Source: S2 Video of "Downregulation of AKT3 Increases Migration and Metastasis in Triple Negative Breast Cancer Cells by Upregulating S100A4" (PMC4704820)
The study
The authors use isoform-specific shRNAs, delivered by lentivirus, to lower one or two of the three AKT kinases (AKT1, AKT2, AKT3) in the human triple negative breast cancer line MDA-MB-231, and test what each isoform does in cell migration and metastasis.

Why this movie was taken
It is one of three scratch-assay movies, each comparing control cells with one double knockdown. Left panel: control cells with scrambled, non-target shRNA (label SCR). Right panel: cells with AKT1 and AKT3 both knocked down (label AKT 1,3). Cells were grown to about 90% confluence, scraped with a 200 μl pipette tip, given fresh medium and filmed at 37°C and 5% CO2. Greyscale transmitted-light images; no fluorescent marker is described. One picture every 5 min, 170 frames, about 14 h; the printed clocks are time of day and partly cut off. A white scale bar is drawn at the lower left of the right panel, but its length is not given.

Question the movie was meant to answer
Does lowering AKT1 and AKT3 together change how the cells move after a scratch, compared with control cells?

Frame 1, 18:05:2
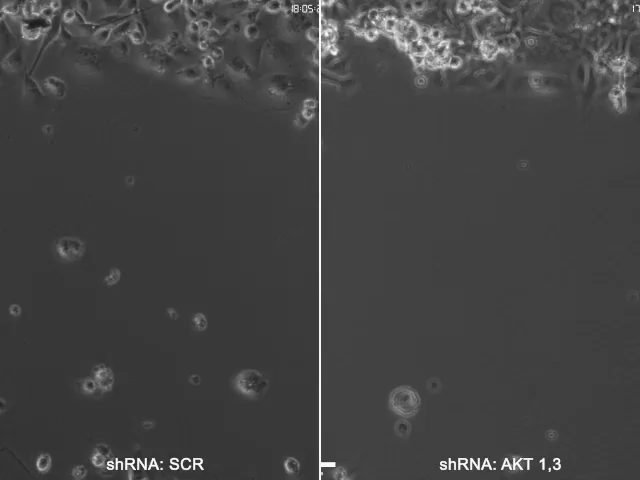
These are two populations of MDA-MB-231 cells, a mesenchymal-type breast cancer line that makes little E-cadherin and so tends to cross a scratch as loosely connected individuals rather than as a tight epithelial sheet. Scraping gives edge cells free space. They normally respond by pushing out actin-driven lamellipodia, forming new adhesions and retracting their rears. PI3K lipid signals recruit AKT to the membrane, where it influences actin, adhesion, survival and growth. In other breast cancer lines AKT1 restrained migration and AKT2 promoted it (PMC5347151), though some studies find AKT1 pro-migratory, and one AKT3 splice form is reported to suppress metastasis in triple negative cells (PMC6873690). Here the knockdown cells have reduced AKT1 and AKT3 and presumably rely mainly on AKT2, so the test is whether losing both speeds or slows movement.

Both populations are now freshly wounded: one margin borders a nearly empty gap, and the opposite margin lies at or beyond the edge of view. Control edge cells include flat, spread cells and some elongated ones, while rounded, refractile cells, probably dislodged by the tip, lie scattered in the gap. The knockdown margin carries piled-up clumps of bright, rounded cells, probably sheet peeled back by scraping, with elongated cells around them; fewer loose cells lie in its gap. These differences may reflect the scratch rather than AKT, so later advance must be judged from each starting edge.

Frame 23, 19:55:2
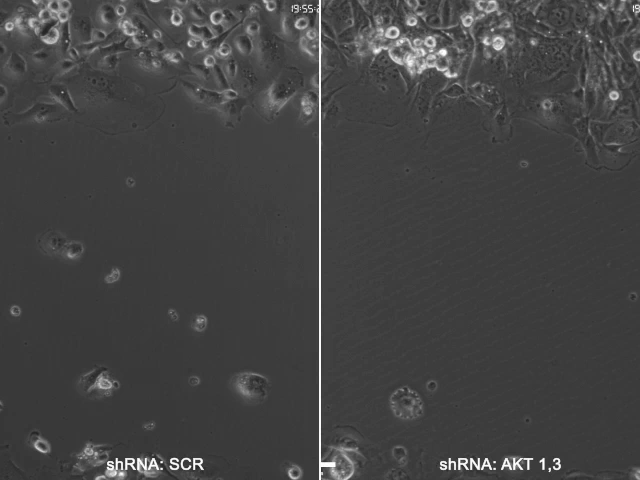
Edge cells in both populations have begun to polarize into the free space, as expected when lost contact lets Rac and Arp2/3-driven actin assembly build lamellipodia and new adhesions anchor them. In the control, one very flat cell has extended a broad, thin lamella beside elongated neighbours, and some loose cells in the gap are flattening.

The AKT1/3-reduced cells respond at least as strongly: narrow, ruffling protrusions and broad lamellae advance, farthest where a bright, rounded cell at the margin seems to flatten and put out a fan-shaped lamella. Their bright clump also shrinks, probably as scraped cells re-spread or detach. So the remaining AKT activity, presumably largely AKT2, is enough for spreading and protrusion.

The knockdown lead is tentative: refocusing early in the interval revealed thin lamellae that may already have existed, although their edges kept advancing afterwards. This is mostly spreading at the front, with no cell yet clearly crossing the gap.

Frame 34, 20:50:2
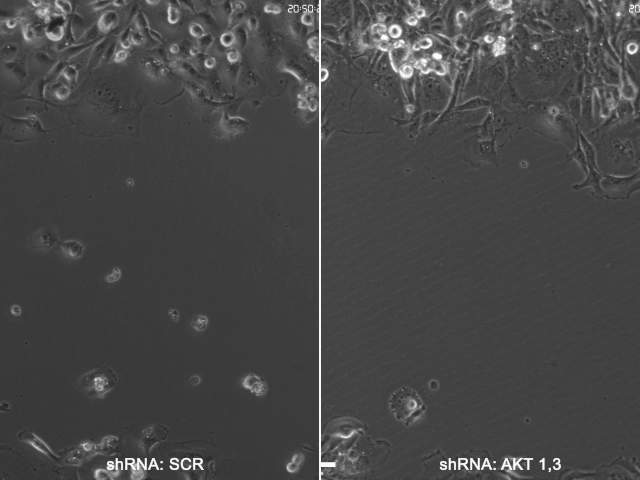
Edge cells are moving from spreading into translocation, pulling their bodies forward behind the lamellae, and the AKT1/3-reduced cells advance farther. Their leading group pushes its broad lamella onward while spindle-shaped cells stretch out behind it, and a second small cell follows its own protrusion into the gap. Elongated cells also stream out of the loosening clump, supporting re-spreading over simple detachment there.

The control margin gains less. Its very flat cell barely advances, perhaps because broad adhesion without strong polarity yields little net movement, but one small neighbour pulls in its body and ruffles ahead. A spread cell in the control gap becomes a compact, two-lobed, refractile body within about 15 minutes; division, contraction or two cells lying together could explain this.

Thin cell edges now enter both gaps from the far side, probably from the opposite margins. The lead would fit loss of a brake on motility supplied by AKT1, AKT3 or both, but starting density and scraping damage still differ, so one field cannot establish this.

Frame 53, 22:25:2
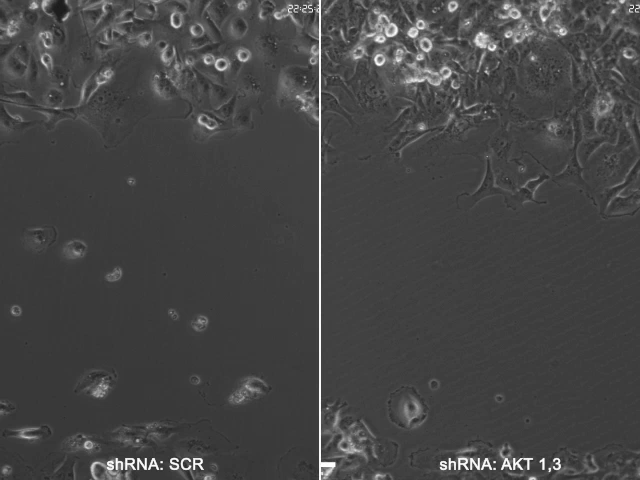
Migration is now uneven along each margin, and the AKT1/3-reduced cells still show the clearer translocation. The small cell that had followed its protrusion into the gap becomes strongly polarized, with a broad lamella in front and a narrow tail still attached behind. Actin is probably driving the front while rear adhesions release slowly. What seemed one cell there resolves into at least two. A spindle-shaped neighbour leaves the leading group but travels largely along the free edge, and that group itself gains little, so motility is not all directed forward. An isolated knockdown cell in the gap stays disc-shaped with ruffles all round and hardly moves: spreading without a front-rear axis.

In the control, the very flat cell widens and pushes out only a short point. Its ruffling neighbour rounds into a sphere and at about 21:50 cleaves within 5 minutes into two equal bright spheres that stay side by side, which is best read as mitosis at the wound edge, although a flat cell lying in front makes the site crowded. The two-lobed gap body opens into a smooth cell with an arc-shaped lamella and a compact, granular partner. Probably two unlike cells were pressed together there, rather than fresh daughters.

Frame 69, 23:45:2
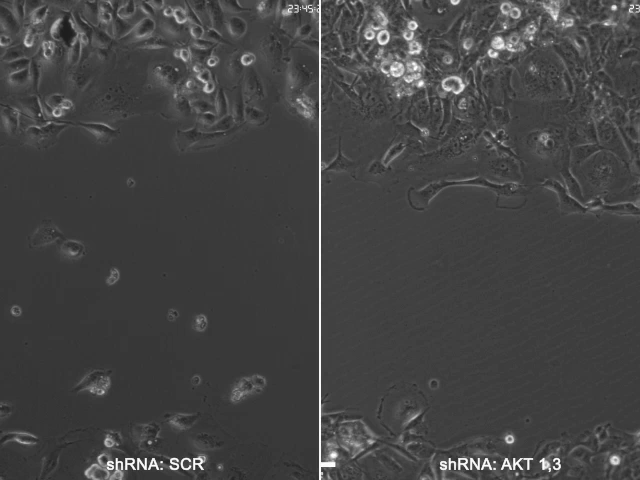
The AKT1/3-reduced front cells are now reorienting more than advancing. The polarized cell with the long tail frees its rear and swings round to lie along the margin, its lamella pulling sideways. It and its neighbours become a long, taut strand, whose cell borders are unclear. The strand's other end then grows a new square lamella into the gap, so protrusion sites shift, probably as local Rac activity moves. Behind it, flat cells hold the ground already gained. The isolated disc-shaped cell thins and stays put while cells of the opposite margin reach it.

The control cells are dividing as well as moving. The two spheres at the margin dim and flatten as separate cells behind a flat neighbour whose broad lamella faces the gap, as recovering daughters would. In the gap, the smooth cell rounds into a sphere at 22:30, holds that shape for at least half an hour and splits in two by 23:15 beside its unchanged granular partner, a clear sign of mitosis in a cell that has hardly travelled. A spindle cell slides along the front of the very flat cell, whose short point withdraws. Both populations are therefore motile; the knockdown keeps its earlier lead but adds little to it here, and turning may limit net closure.

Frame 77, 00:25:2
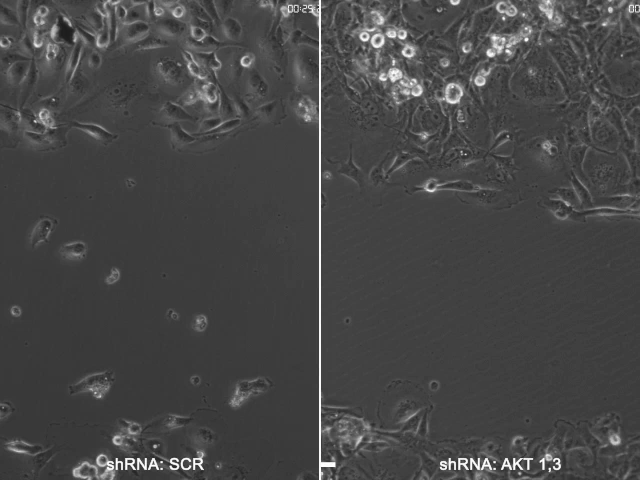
The AKT1/3-reduced front remains busy but gains almost no ground, because one protrusion collapses as another grows. In the long strand, the former leading fan narrows and folds to a spindle tip over about 20 minutes, and that end then rounds into a bright knob within 5 minutes. At the other end, the square lamella widens into a broad, ruffling sheet facing the gap. The strand now looks like three cells end to end: a rounded one, a spindle and a flatter neighbour. Probably actin assembly fails, adhesions let go and myosin contraction dominates at the first end, while Rac-driven protrusion persists at the last. Neighbouring spindle cells still lie along the margin.

The control margin also barely moves, with spindle cells aligned along its edge. In its gap, two touching cells separate: the flatter one retracts its contact and becomes compact and elongated, which fits contact inhibition of locomotion. Control cells can therefore repolarize too, so this interval adds no new evidence of faster knockdown migration.

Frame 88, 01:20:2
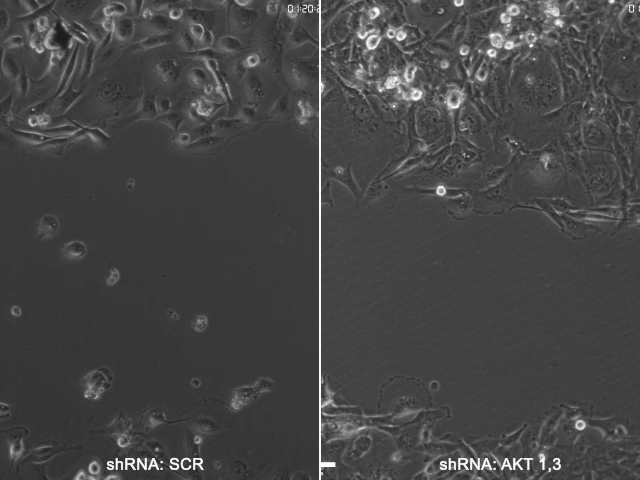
The AKT1/3-reduced front gains a little ground again, now partly because a cell from the second row joins it. A spindle cell behind the margin flattens, moves forward and pushes a ruffling lamella to the free edge beside the long strand. The strand's own broad sheet shrinks to a small, compact lobe. A thin process from the neighbouring edge group reaches toward the newcomer, and that group opens a new fan into the gap. Leadership thus passes between cells, probably as Rac-driven protrusion starts wherever an edge is free.

The bright knob becomes a compact sphere and slides along the strand while the spindle stretches past it, so it is probably the former fan cell, rounded and weakly attached, sitting on its neighbour.

Control margin cells still lie along their edge, with little net advance. In their gap, two elongated cells become rounder, one spreading with ruffles, so they lose front-rear polarity and barely travel. This modestly favours the knockdown, but its scratch remains wide open.

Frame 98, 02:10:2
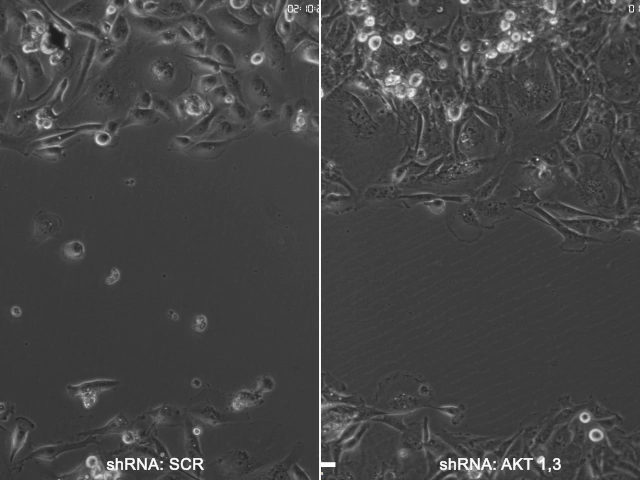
A front cell in the AKT1/3-reduced population now leaves its neighbour. The compact lobe at the end of the long strand pulls clear, its body moves into the gap behind a smooth, rounded lamella, and a narrow spindle stays along the margin. Loss of that contact probably lets actin assembly concentrate at the free edge. The second-row newcomer moves up alongside, and the neighbouring group's fan advances slightly. The bright sphere on the spindle loses its refractility and flattens beside it within about 10 minutes. The strand was therefore at least three cells, and the rounded one was alive and re-adhering as a single cell, which argues against mitosis.

The control margin again gains little. One of its spindle cells abruptly rounds up, as does a cell in the opposite knockdown margin, where another is already a sphere; mitotic rounding is likely, but none has divided yet. In the control gap, one cell spreads into a thin disc and another forms a broad, bar-like front, with little travel. The knockdown lead therefore grows modestly, through a few cells.

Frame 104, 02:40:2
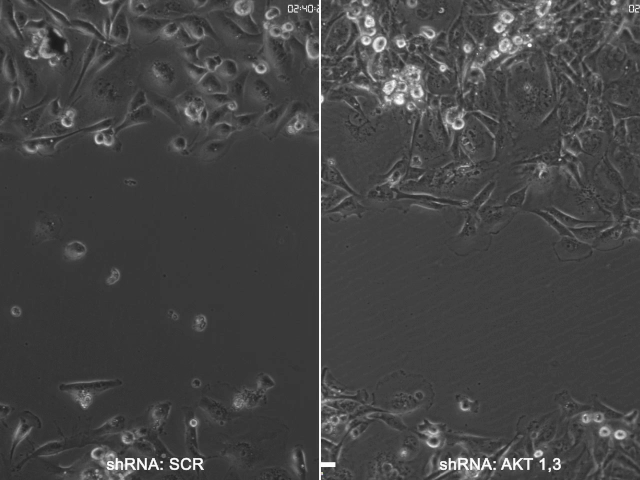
Proliferation now shows alongside migration in the AKT1/3-reduced population too. Both rounded cells in its opposite margin become pairs of bright daughters, one about half an hour after rounding and the other after staying round for over two hours, perhaps through a delay in mitosis. The rounded control margin cell also pinches into two touching lobes. Lowering AKT1 and AKT3 therefore does not prevent division here. Division could add cells to either edge, so closure would not measure motility alone.

The AKT1/3-reduced front cell that left its neighbour elongates into the gap, its body following the lamella while a tail still reaches back to the margin. The neighbouring group's fan advances too, as a cell body moves in behind it, so protrusion is becoming translocation. The small cell on the spindle flattens along it, supporting re-adhesion. In the opposite margin, a long process breaks its link, leaving a small, compact, ruffled body in the gap, either a freed cell or a fragment.

Control edge cells gain little and one rounds up, while the bar-fronted gap cell widens without travelling. The knockdown lead grows slightly again.

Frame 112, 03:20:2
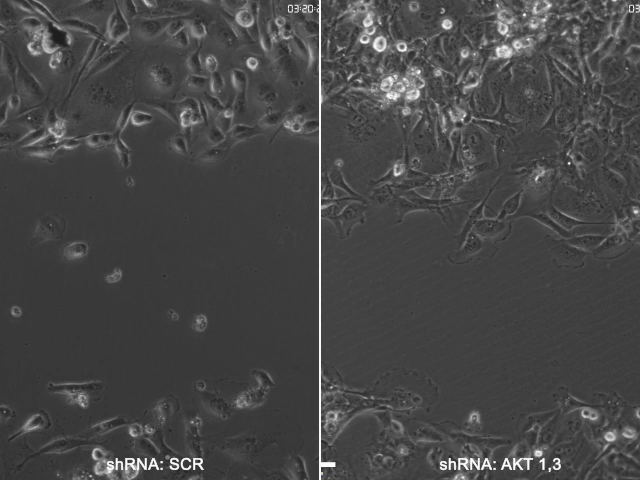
The AKT1/3-reduced population now advances as a small, loosely linked group. The detached front cell moves its body farther into the gap behind a ruffling lamella, while the second-row newcomer comes up beside it and opens its own fan. A spindle cell and a neighbour behind them stretch thin processes toward the pair, so followers keep contact, although whether they pull or are pulled is unclear. The neighbouring group's fan also gains a little. The spindle left on the margin shortens and broadens with a jagged free edge, suggesting renewed protrusion. Just behind it, another cell rounds up, perhaps entering mitosis. In the opposite margin, the small compact body moves back to the edge, so that motility yields no closure.

In the control, the two lobes of the divided margin cell dim and flatten side by side along the edge, as recovering daughters would. A separate neighbour that had been squeezed behind them extends between them and the gap, turning into a spindle that points into free space, so a bystander rather than a daughter makes the forward move. The gap cells change shape but scarcely travel; the bar-shaped front narrows and slips sideways. The knockdown lead again grows modestly, from few cells.

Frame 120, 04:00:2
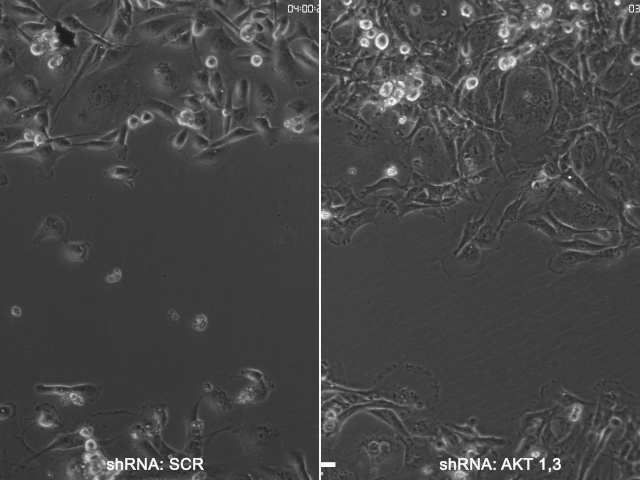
The AKT1/3-reduced front keeps advancing through the same few cells. The detached leader spreads its ruffling lamella and its body follows, while the second-row newcomer loses its broad fan and stretches out behind it. This suggests that the newcomer's free edge is now partly shielded by the leader. The neighbouring group gains slightly as its fan fills with cell body, and a thin new lamella opens beyond the spindle cells left on the margin. Broader protrusions also appear along the opposite edge.

The control margin now shows its clearest departure. The spindle pointing into the gap lets go of the margin within about 5 minutes, draws its body forward into a small ruffling cell and settles against a small loose body just ahead. Such a sudden step fits a stretched cell whose rear adhesions fail and whose tail recoils. A neighbour that had rounded up becomes two bright daughters, so division again adds cells to that edge.

The rounded knockdown cell I thought might enter mitosis does not divide; a flatter cell spreads beneath it. Most other control gap cells barely travel. The knockdown keeps its lead, but both gaps stay wide open, and control cells can evidently leave their margin too.

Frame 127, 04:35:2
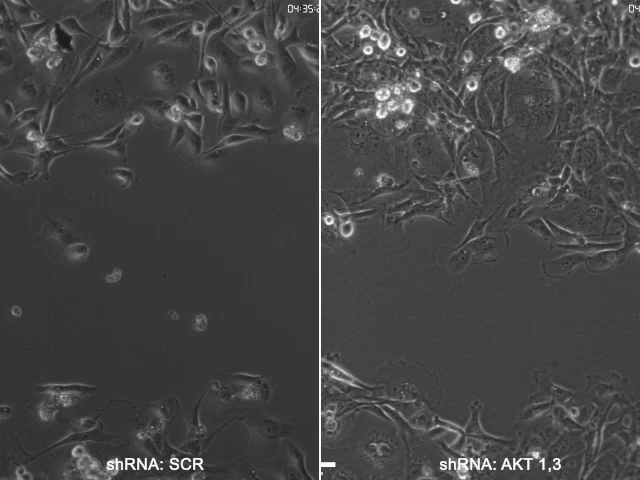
The AKT1/3-reduced front spreads sideways more than it advances in this interval. The second-row newcomer flattens beside the leader and opens a broad lamella away from it. The leader shifts its own ruffling front to its opposite flank, gaining only a little ground. Contact probably suppresses protrusion between them, leaving Rac-driven actin assembly at their outer edges. Farther along the margin, a flat cell pulls in its lamella over about 15 minutes and becomes a bright oval body. This could be mitotic rounding or simple contraction, and it costs ground there. The neighbouring group's fan creeps forward with a flatter cell beside it, and opposite-margin cells raise a pointed process and broader lamellae into the gap.

In the control, the recently departed cell curls and ruffles but barely travels. One bright daughter seems to flatten into the edge. An elongated cell crawls into the field from the side, ahead of the margin and roughly parallel to it, and another edge cell pushes a broad lamella into the gap and meets it, so control cells still migrate but largely along the wound. The knockdown keeps its lead without clearly widening it.

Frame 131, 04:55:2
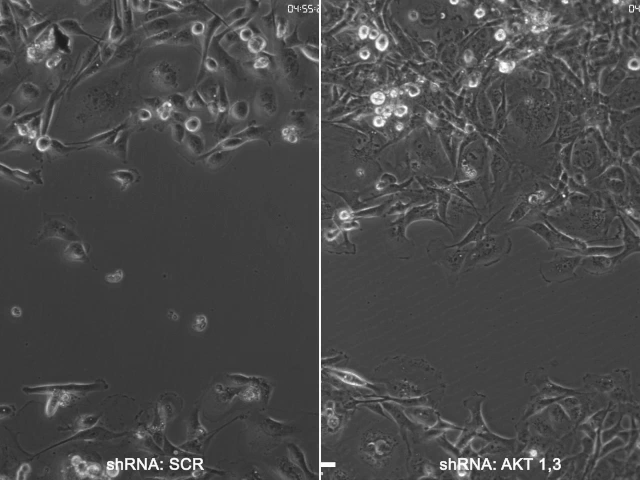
Division again accompanies movement at the AKT1/3-reduced edge. The bright oval cell there pinches into two lobes that move apart, and the outer one soon flattens with a small lamella at the gap. This favours mitotic rounding over simple contraction, with adhesion recovering quickly after probable cytokinesis. Meanwhile the leader and its companion keep ruffling along their outer flanks but gain almost no ground, so protrusions are not becoming translocation. A nearby edge is pulled into a smooth, concave arc, probably by actomyosin tension between anchored points. The group beyond them creeps forward slightly.

In the control, the edge cell that had reached across to its neighbour withdraws and rounds into a bright sphere, breaking that link and giving up ground. Another cell just behind the edge also rounds up; mitosis is likely, but neither has divided. A loose gap cell flattens and extends a thin process, while the recently departed cell hardly moves.

The knockdown keeps its lead, but this interval adds little evidence of faster migration.

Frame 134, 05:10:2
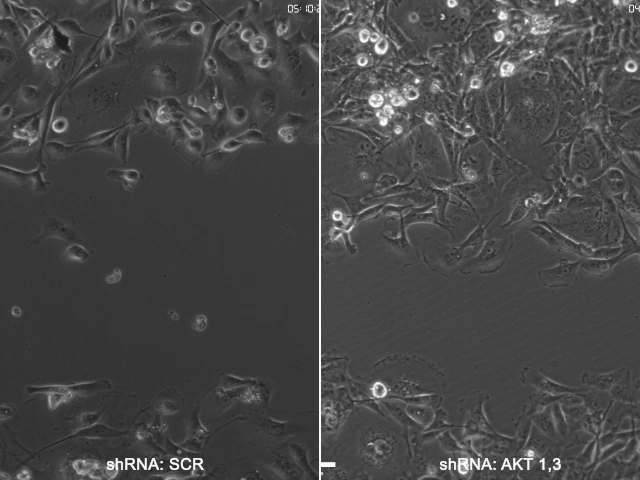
Cell division, more than net migration, marks this interval in both populations. The rounded control cell just behind the edge pinches into two lobes within about 5 minutes and both dim as they begin to re-spread, confirming the suspected mitosis. The other rounded control cell stays an undivided sphere and shifts away from the gap. In the opposite AKT1/3-reduced margin, a refractile spindle cell rounds up within about 10 minutes. Loss of adhesion and a stiffening actomyosin cortex, probably on mitotic entry, would explain this, though contraction alone remains possible.

The knockdown leader and its companion keep ruffling but their bodies stay put. Beside them, a flat cell draws in and tilts its lamella toward the pair, while the outer daughter at the margin swaps its small lamella for a narrower process. The group beyond creeps forward only slightly.

The departed control cell becomes compact without travelling, and a gap cell withdraws its recent thin process. Neither population gains much ground, so the knockdown's lead is unchanged.

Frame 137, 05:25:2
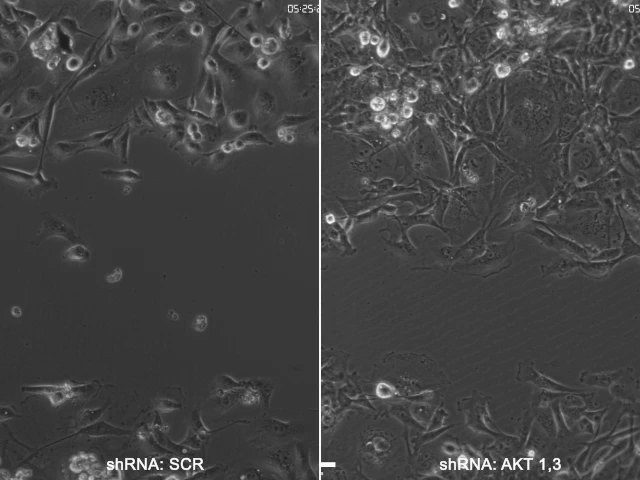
Protrusions reorganize here without becoming translocation, and the AKT1/3-reduced front slightly loses ground. The group beyond the leading pair pulls in its square fan, leaving a narrow point, so a protrusion that had been creeping forward for some time collapses, probably as its adhesions fail to hold against myosin contraction. Within the pair, leadership begins to change hands: the second-row newcomer widens a fan facing the gap, while the former leader loses its curved lateral lamella for a thin edge and its body falls back a little. A probable daughter at the margin re-spreads, and one flat cell in the opposite margin broadens. The rounded cell there becomes teardrop-shaped beside a thin process and does not divide, weakening the mitosis reading.

The undivided control sphere shifts several cell diameters away from the gap, mostly within 5 minutes. That is too fast for crawling, so it is probably loosely attached and drifting or rolling. The two recent control daughters round up again side by side, and a refractile spindle at the edge becomes two small linked spheres within about 10 minutes, through contraction or division. The departed cell stretches parallel to the margin, leaving the small loose body behind. The knockdown lead persists but does not grow.

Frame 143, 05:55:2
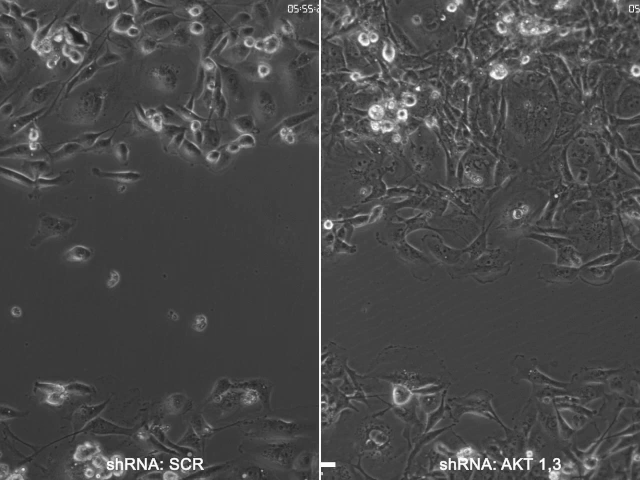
The AKT1/3-reduced front recovers a little ground, as collapsed protrusions are rebuilt in the same places. The group beyond the leading pair replaces its narrow point with a square fan, and its neighbour pushes out a rounded one, so the earlier retraction was temporary. The newcomer keeps a ruffled edge facing the gap, while the former leader beside it turns aside with a curved lamella, and a smooth arc behind them suggests actomyosin tension between anchored cells. Their bodies still move little, so this is mainly renewed actin-driven spreading. In the opposite margin, the teardrop cell broadens without dividing, further weakening the mitosis reading.

In the control, the small linked spheres at the edge move apart as two cells, favouring division. The cell beside them then pulls in its pointed tip and rounds into a bright body against one of them, possibly entering mitosis. Elsewhere a long process linking the sheet to an edge cell disappears within about 10 minutes, probably by adhesion release and recoil. In the gap, the flat cell draws away from its compact neighbour. These control cells contract and rearrange with little net advance, so the knockdown keeps a modest lead.

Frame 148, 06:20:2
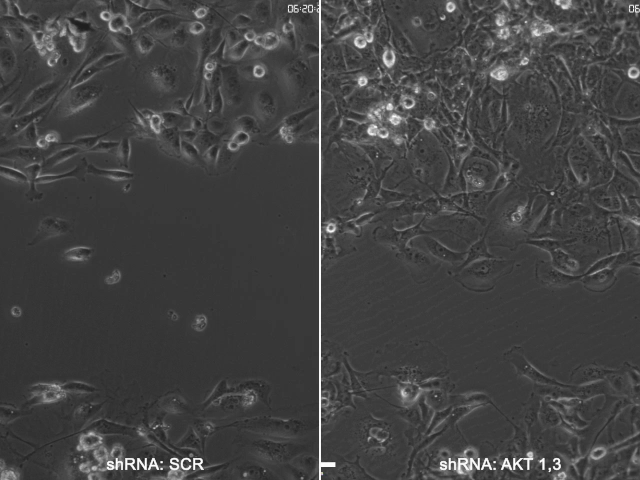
The AKT1/3-reduced front turns some of its rebuilt protrusion back into movement. The second-row newcomer, now the leader, swaps its irregular, ruffled edge for a smoother, rounded lamella that pushes into the gap, and its body follows a little; probably actin assembly is now concentrated on one front. The former leader draws in its curved lamella and becomes more spindle-shaped, so it adds little. In the group beyond, the rounded fan creeps forward. At the opposite margin, a pointed cell stretches a broad process into the gap, while the teardrop cell dims and flattens undivided, now favouring temporary contraction over mitosis.

In the knockdown clump, a large bright sphere breaks up within about 5 minutes into small bright bodies. Death is possible, since AKT supports survival, but one cell cannot link it to the knockdown.

In the control, the departed cell regains contact with edge cells stretching toward it, a rounded edge cell flattens, and one neighbour extends a short process. Net advance remains small, so the knockdown's lead grows slightly.

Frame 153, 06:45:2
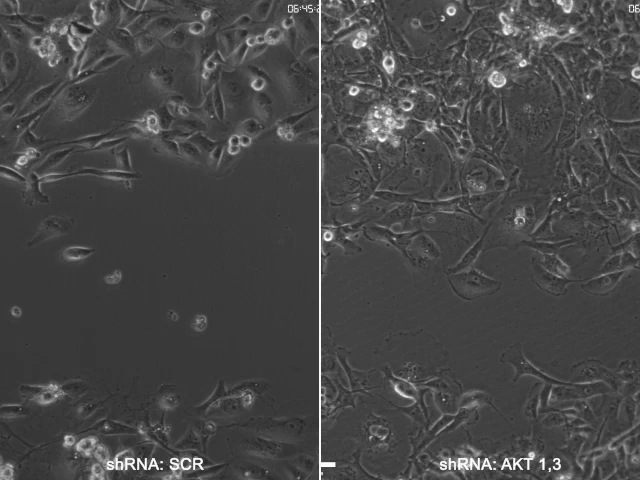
The AKT1/3-reduced leader turns its protrusion into real translocation. This cell, which came from the second row, moves its body into the gap behind a broadening fan-shaped lamella, while a narrow stalk stretches back to the margin and the former leader stays behind. This is clear front-rear polarity, probably with Rac-driven actin assembly in front and slower adhesion release behind, though the stalk may include a follower spindle. Two neighbours in the group beyond extend more distinct fans and gain slightly. In the opposite margin, the pointed cell widens its front, and the formerly teardrop-shaped cell, now a refractile spindle, elongates toward the gap. Behind the front, an irregular bright cell becomes a sphere, possibly entering mitosis.

In the control, the larger lobe of the remaining two-lobed edge body pinches in two between successive frames, leaving three spheres. That lobe was therefore probably a mitotic cell beside a smaller one, though tripolar division cannot be excluded. The departed cell and its neighbours align into a strand along the edge, while gap cells barely travel. The knockdown lead grows modestly, mainly through its leader.

